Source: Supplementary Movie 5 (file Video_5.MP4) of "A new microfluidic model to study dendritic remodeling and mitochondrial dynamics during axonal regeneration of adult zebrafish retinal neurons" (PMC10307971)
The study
The authors crush the optic nerve of adult zebrafish, culture the retinal cells two days later in a two-compartment device, cut the axons by vacuum suction, and film individual neurons live.

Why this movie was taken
To follow individual axons after cutting on day 3 in culture (DIV 3). Cells are from Tg(Tru.gap43:GFP)mil1 fish; GFP, shown in grey, is driven by the gap43 promoter and labels retinal ganglion cells. Single panel: somatodendritic compartment with cell bodies at left, horizontal microgrooves (450 µm long) in the middle, axonal compartment at right. Axons were cut at the border of the microgrooves and axonal compartment just before filming. The caption gives 0-8 h after injury; the methods give one image per 30 min. No clock or scale bar is visible. Coloured arrowheads were added by the authors to point out individual axons; the colours mark different categories of axon behaviour.

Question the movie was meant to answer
What does each axon do in the hours after axotomy, and do axons differ in behaviour or timing?

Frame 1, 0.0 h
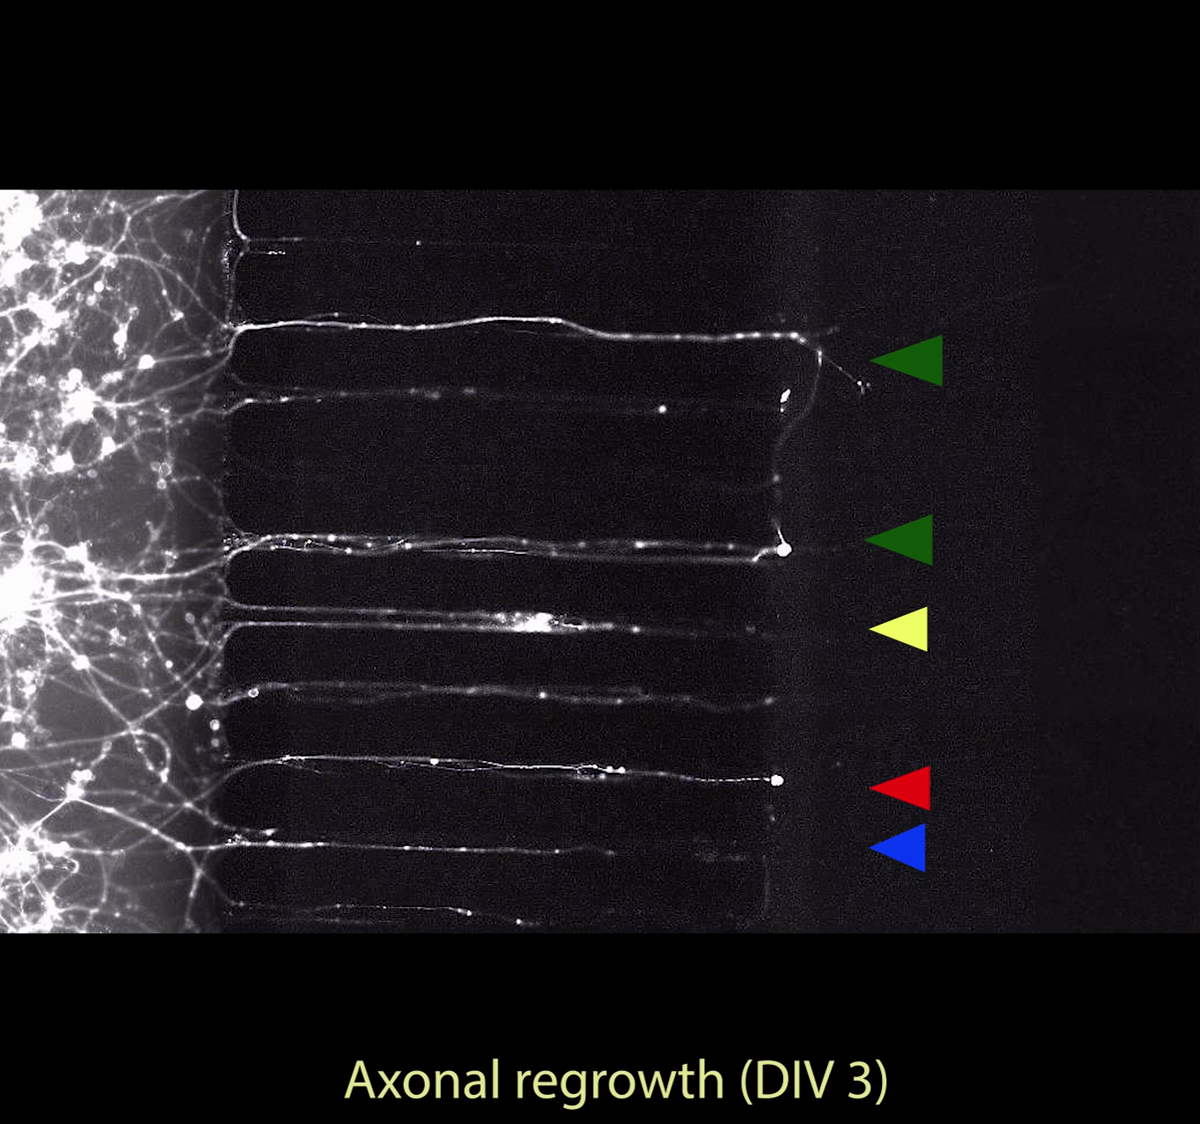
These are adult retinal ganglion cells in the first moments after losing their distal axons, with somata and stumps still connected. The gap43-driven GFP marks cells with an active growth-associated promoter; adult zebrafish ganglion cells switch this reporter on after optic nerve crush (PMC4391235), so the crush before culture probably primed them. Somata and a dense neurite mesh fill the somatodendritic compartment, and axons funnel into the microgrooves, several often sharing one groove. The soma normally supplies membrane, organelles and cytoskeletal proteins along microtubules, while the tip assembles them into a growth cone. Cutting removes that tip, so each cut axon must reseal its membrane, limit calcium-driven cytoskeletal breakdown and build a new growth cone, or else retract or degenerate.

The axonal compartment is now almost empty, as expected after suction. Two stumps end at the groove exit in bright bulbs, probably cargo and membrane piling up at the cut. One axon still sends thin processes past the exit, either spared remnants or very early outgrowth; a single frame cannot tell. Other fibres fade or end inside their grooves. They may have died back, or may never have reached the cut at the exit, so not every axon here is certainly injured. One groove holds a large swelling partway along. Beading along many shafts could be transported cargo or injury varicosities. Following each tip will show which axons regrow, stall, die back or grow in for the first time.

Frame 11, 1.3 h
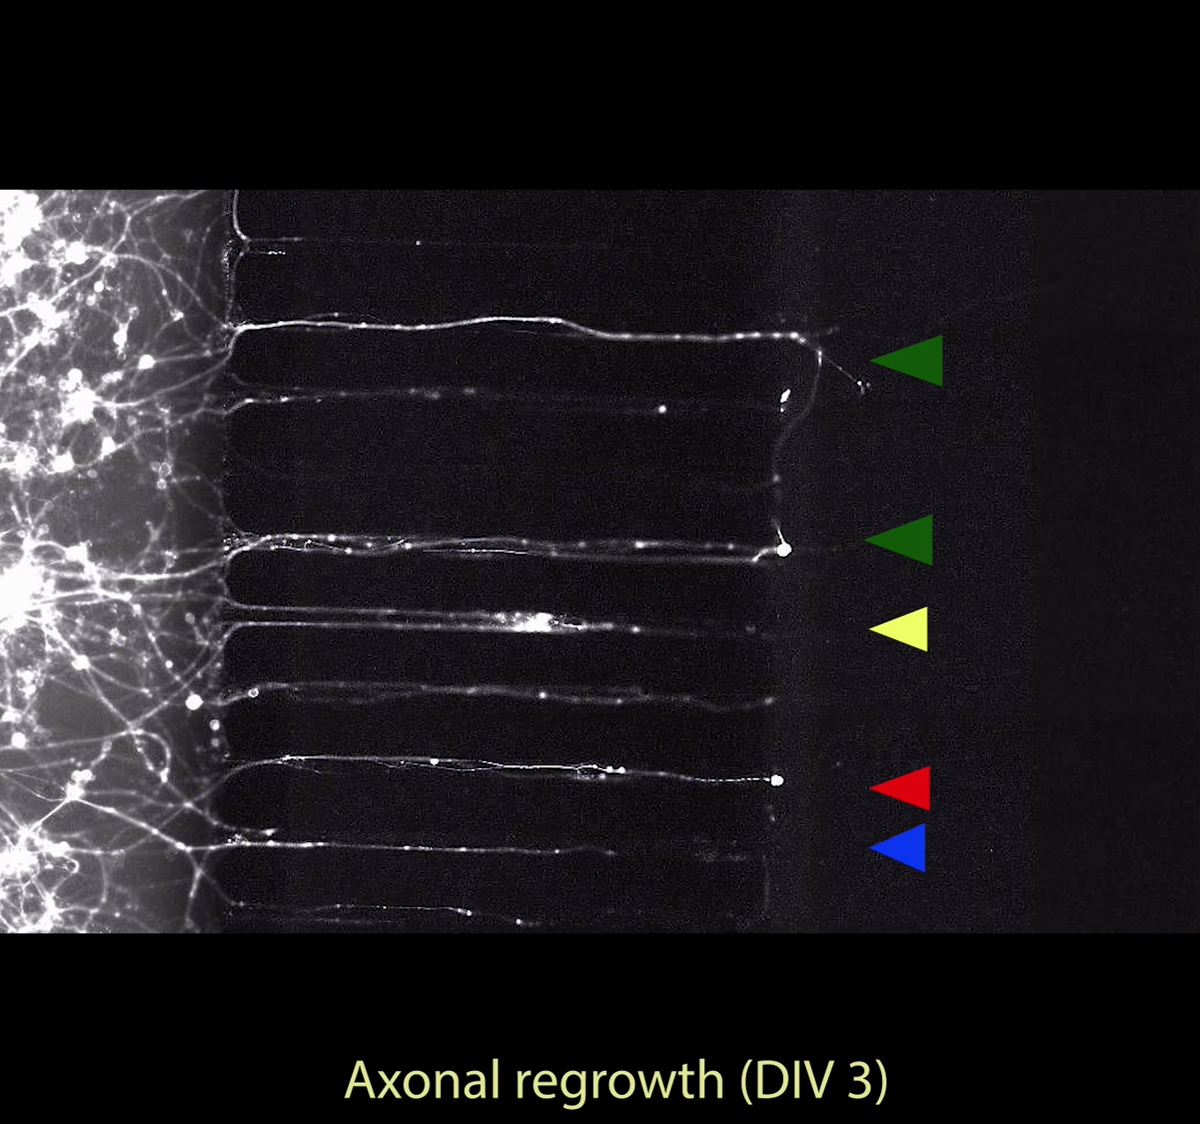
No axon visibly regrows, retracts or fragments over this interval. The two end bulbs still sit at the groove exit, the axon reaching past it keeps the same fine processes, and the swollen axon is unchanged. Even the beads along the shafts and the neurites around the somata hold their positions. That is hard to square with more than an hour in living neurons, because axonal transport normally moves cargo within minutes and fine processes remodel quickly. The opening image is therefore probably being held while the arrowheads mark the axons, so the labelled 1.3 h may not be real elapsed time.

This stillness should not be read as a lag before regrowth, nor as evidence that the stumps have resealed or stabilised. It also leaves open whether the shaft beads are moving cargo or fixed varicosities, and whether the processes beyond the exit are spared remnants or new growth.

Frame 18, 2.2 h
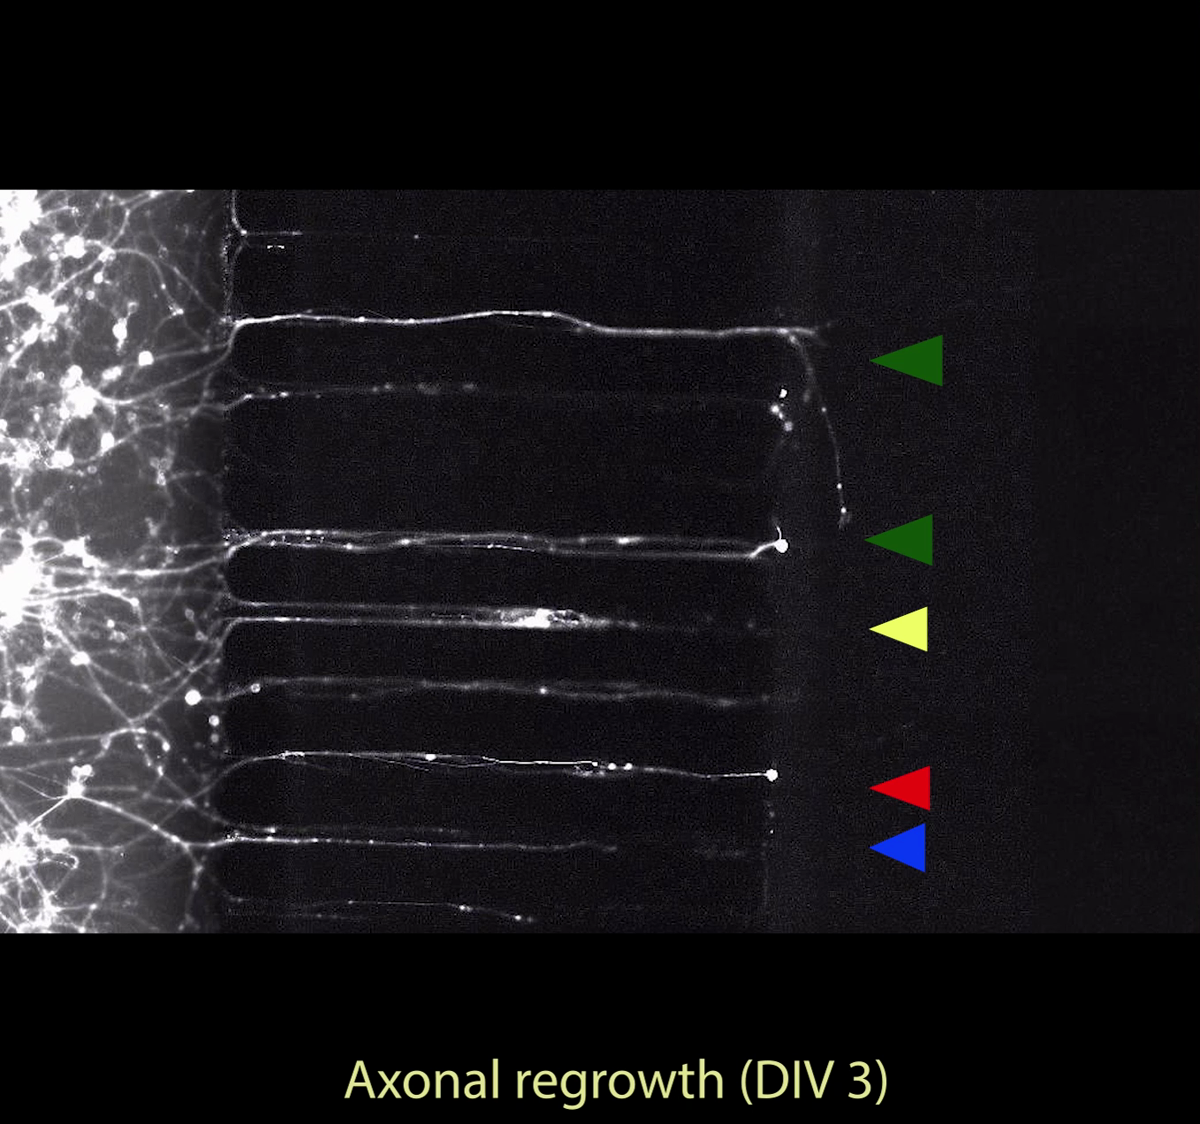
The uppermost axon is now regrowing. Its leading process beyond the groove exit has lengthened by roughly 100 µm, scaled to the 450 µm grooves, and turns along the compartment border. The tip advances in both steps, which fits an active growth cone in which microtubules fill new axon behind actin-driven protrusion, supplied from the still-connected soma. So that process is living, growing axon, although it could have started from a spared remnant. A sister process curving along the border fades over the same period, leaving beads near the next exit. It has probably been withdrawn or fragmented.

In the groove below, a bright bead runs about 90 µm outward and joins the cluster at the exit, so some beads are mobile cargo or detached material, not fixed varicosities. The second and red-marked stumps keep their end bulbs, the swelling stays in place, and the blue-marked axon still stops mid-groove. Regrowth is therefore not synchronous: equally recent cuts leave neighbours stalled. The renewed movement also supports the held opening image.

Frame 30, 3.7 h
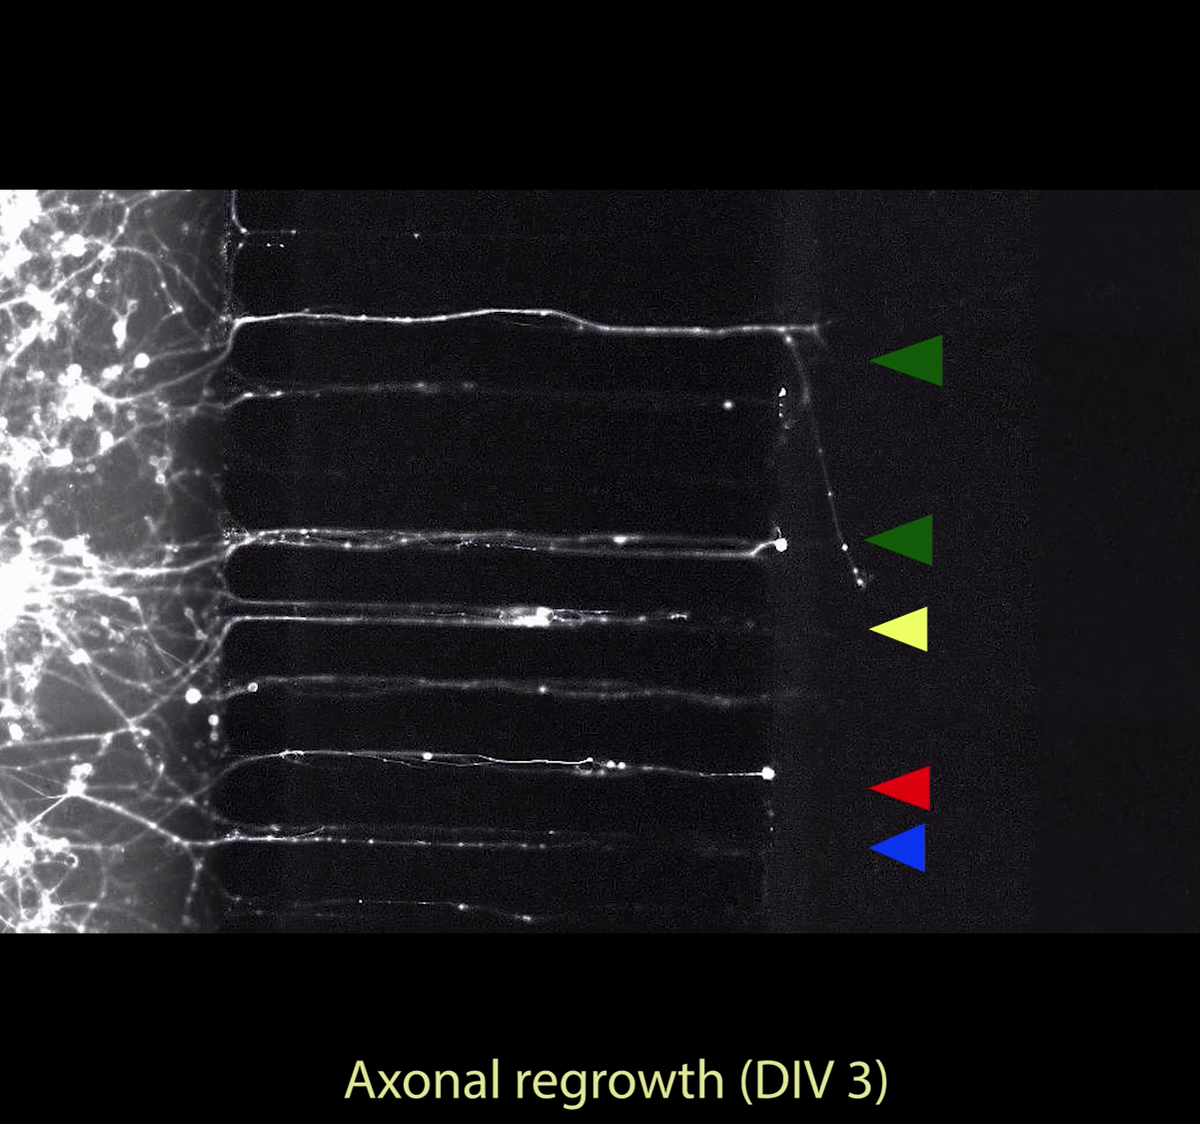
The uppermost axon keeps regrowing while its neighbours diverge. Its leading tip advances about another 50 µm, and the trailing shaft runs straighter, which suggests that the growth cone is pulling on it as new axon is added. The short branch straight ahead of the groove hardly moves, so this axon is investing in one branch over the other.

The yellow-marked groove now carries a growing tip. A bright, beaded end lies about 70 µm short of the exit, where none was visible before. It sits to one side of an older, much fainter fibre that already reached the exit, so it is probably a separate axon growing out for the first time, not a cut stump regrowing; the authors use yellow for newly outgrowing axons. Transported material entering an old fibre is less likely, and tip advance in later frames would exclude it. The large swelling behind the tip keeps nearly the same size, so nothing shows it feeding this growth.

The blue-marked axon dims over its last 50 µm or so, consistent with dieback or thinning, and a thin process now leaves its shaft about 60 µm inside the groove, either a side sprout or a neighbour peeling away. The second axon's bulb holds its place. The red-marked bulb slips back about 3 µm, or 7 µm since the cut, so that stump is shortening slowly. Intact connection to the soma is evidently not enough for prompt regrowth.

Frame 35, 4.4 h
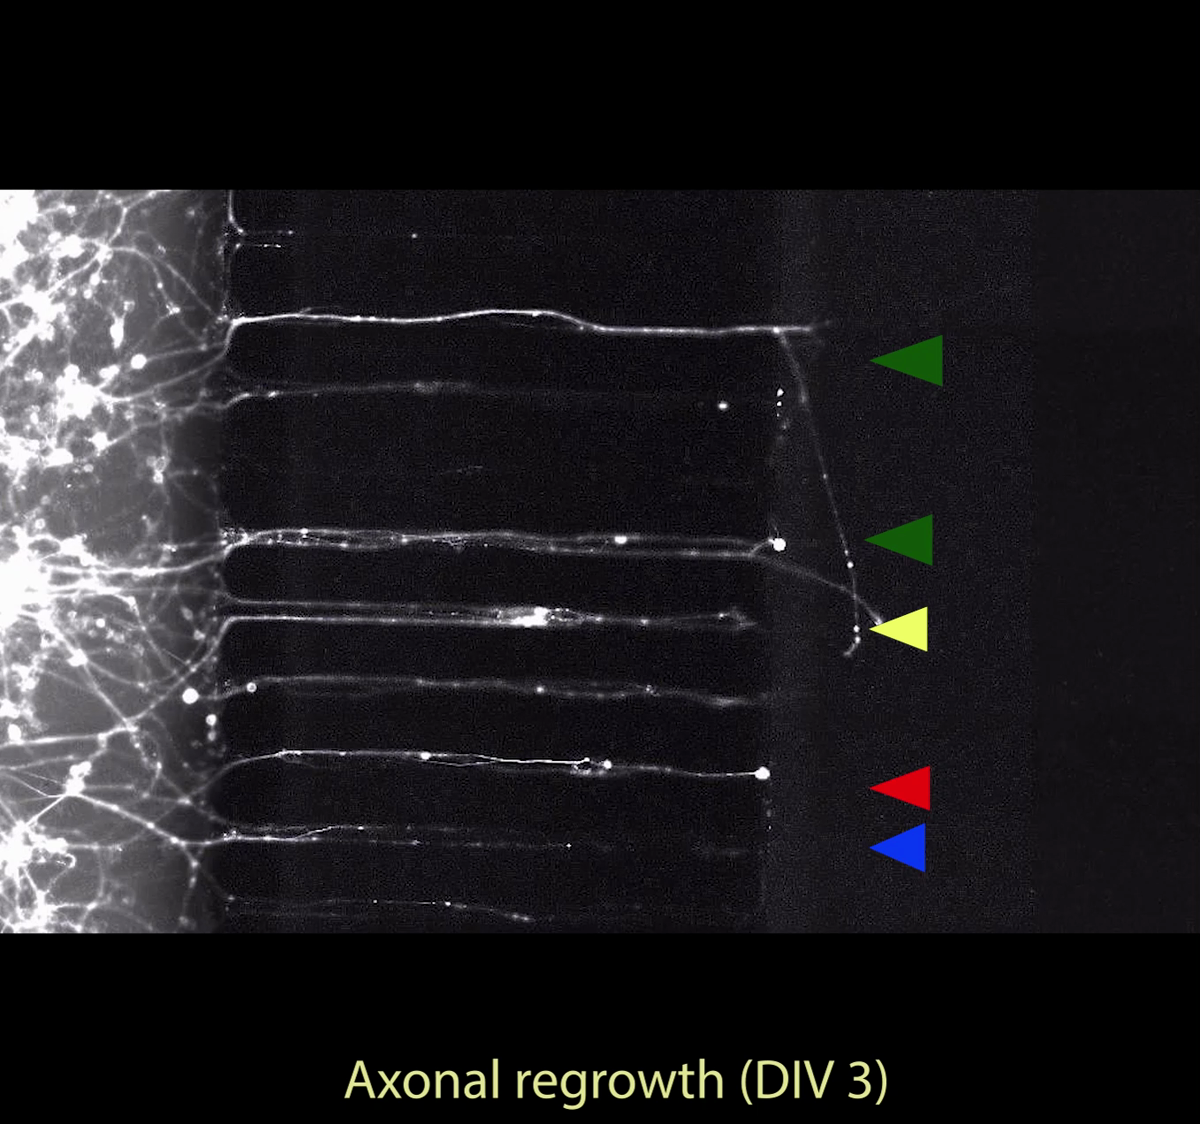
The second axon has left its stalled state. A smooth process about 120 µm long now crosses into the axonal compartment, absent in the previous recorded image. It leaves the shaft some 20-25 µm behind the end bulb, which stays put. The likely reading is that a new growth cone formed behind the cut tip, where microtubules and membrane supply are intact, while the bulb is bypassed like a retraction bulb. Because axons share this groove, a neighbour could instead have grown past. Either way, a persistent bulb does not mean regrowth has failed.

The blue-marked axon is breaking up. Its shaft loses about half its signal along some 190 µm in one step and is left as separate beads and faint fragments, while the 80 µm nearest the soma stays bright. Loss along the whole stretch at once fits fragmentation better than slow dieback from the tip. The thin process leaving the surviving part has lengthened to about 55 µm, possibly a sprout replacing the failing shaft.

The yellow-marked axon advances another 55 µm or so, and its tip splays like a growth cone just short of the exit. That supports true outgrowth over refilling of an old fibre. The uppermost axon adds about 60 µm, and its tip now bends back toward the grooves, so it is still exploring. The red-marked bulb has slipped back to about 9 µm behind its starting point. Similar cuts therefore leave axons regrowing early, regrowing late, shortening or fragmenting.

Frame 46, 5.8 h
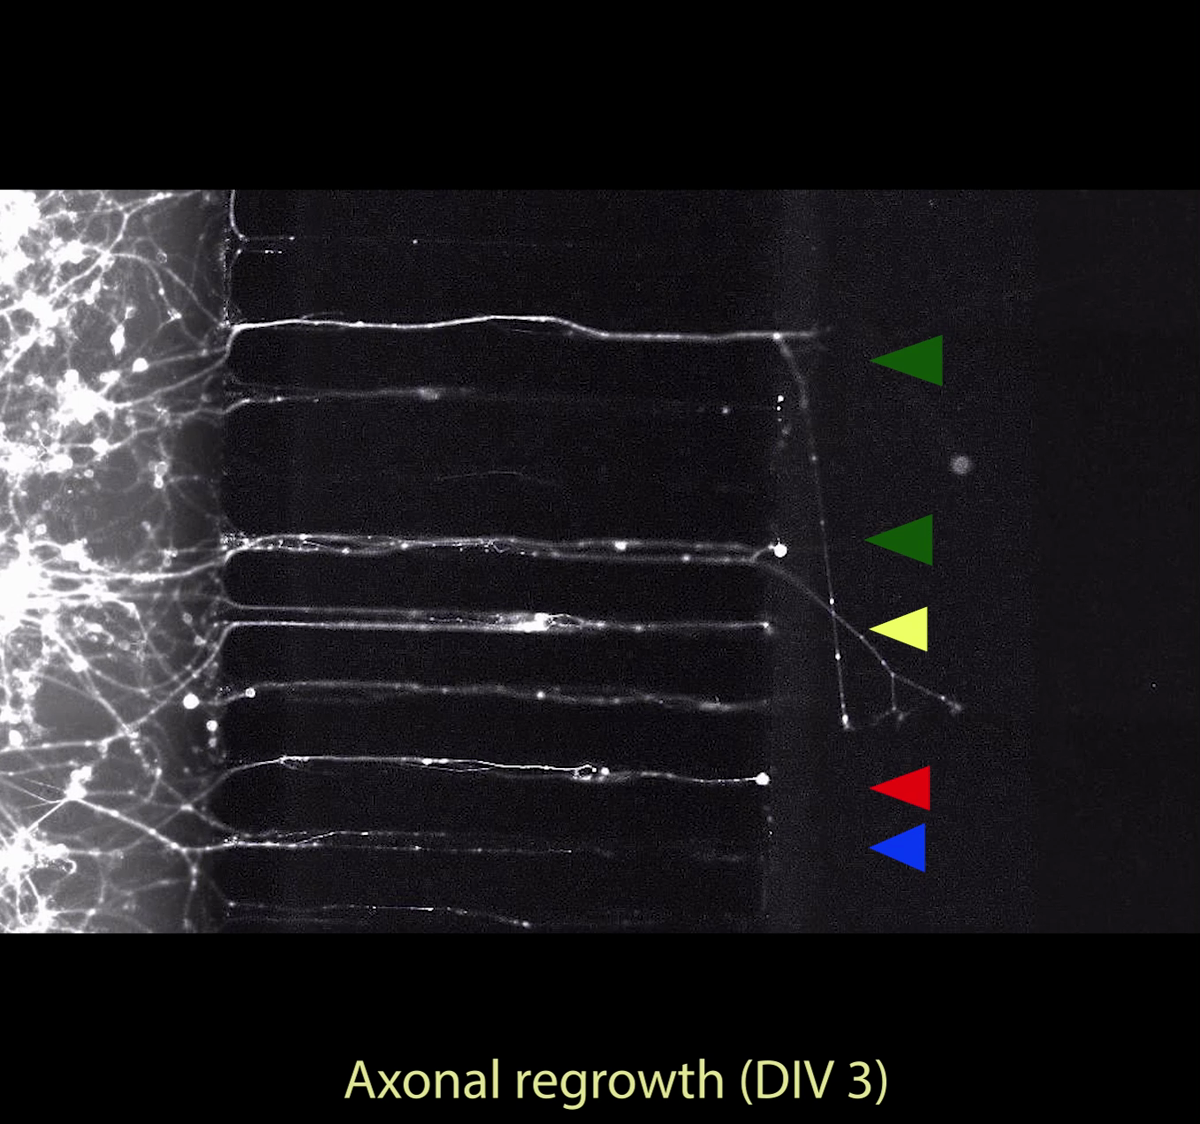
The two leading regenerators are now exploring the axonal compartment with active growth cones. The second axon's new process gains roughly 90-100 µm and forks, sending a side branch of about 40 µm toward the neighbouring grooves, and both ends splay. Such a fork could come from a growth cone splitting or from a branch budding off the shaft; the branching step itself is not captured. The bypassed end bulb stays put, so regrowth still does not depend on reusing it.

The uppermost axon extends about 55 µm, and its hooked tip and bowed shaft have straightened, as expected if an adhering growth cone pulls the shaft taut. Its branch straight ahead is still nearly static.

The yellow-marked axon reaches the groove exit but gains only 10-15 µm, and its splayed tip has become compact, which suggests a slowed or pausing growth cone. The red-marked bulb remains stalled and the blue-marked axon shows no clear regrowth. These changes appear in one step after a held image, so growth speeds cannot be read reliably from the labelled times.

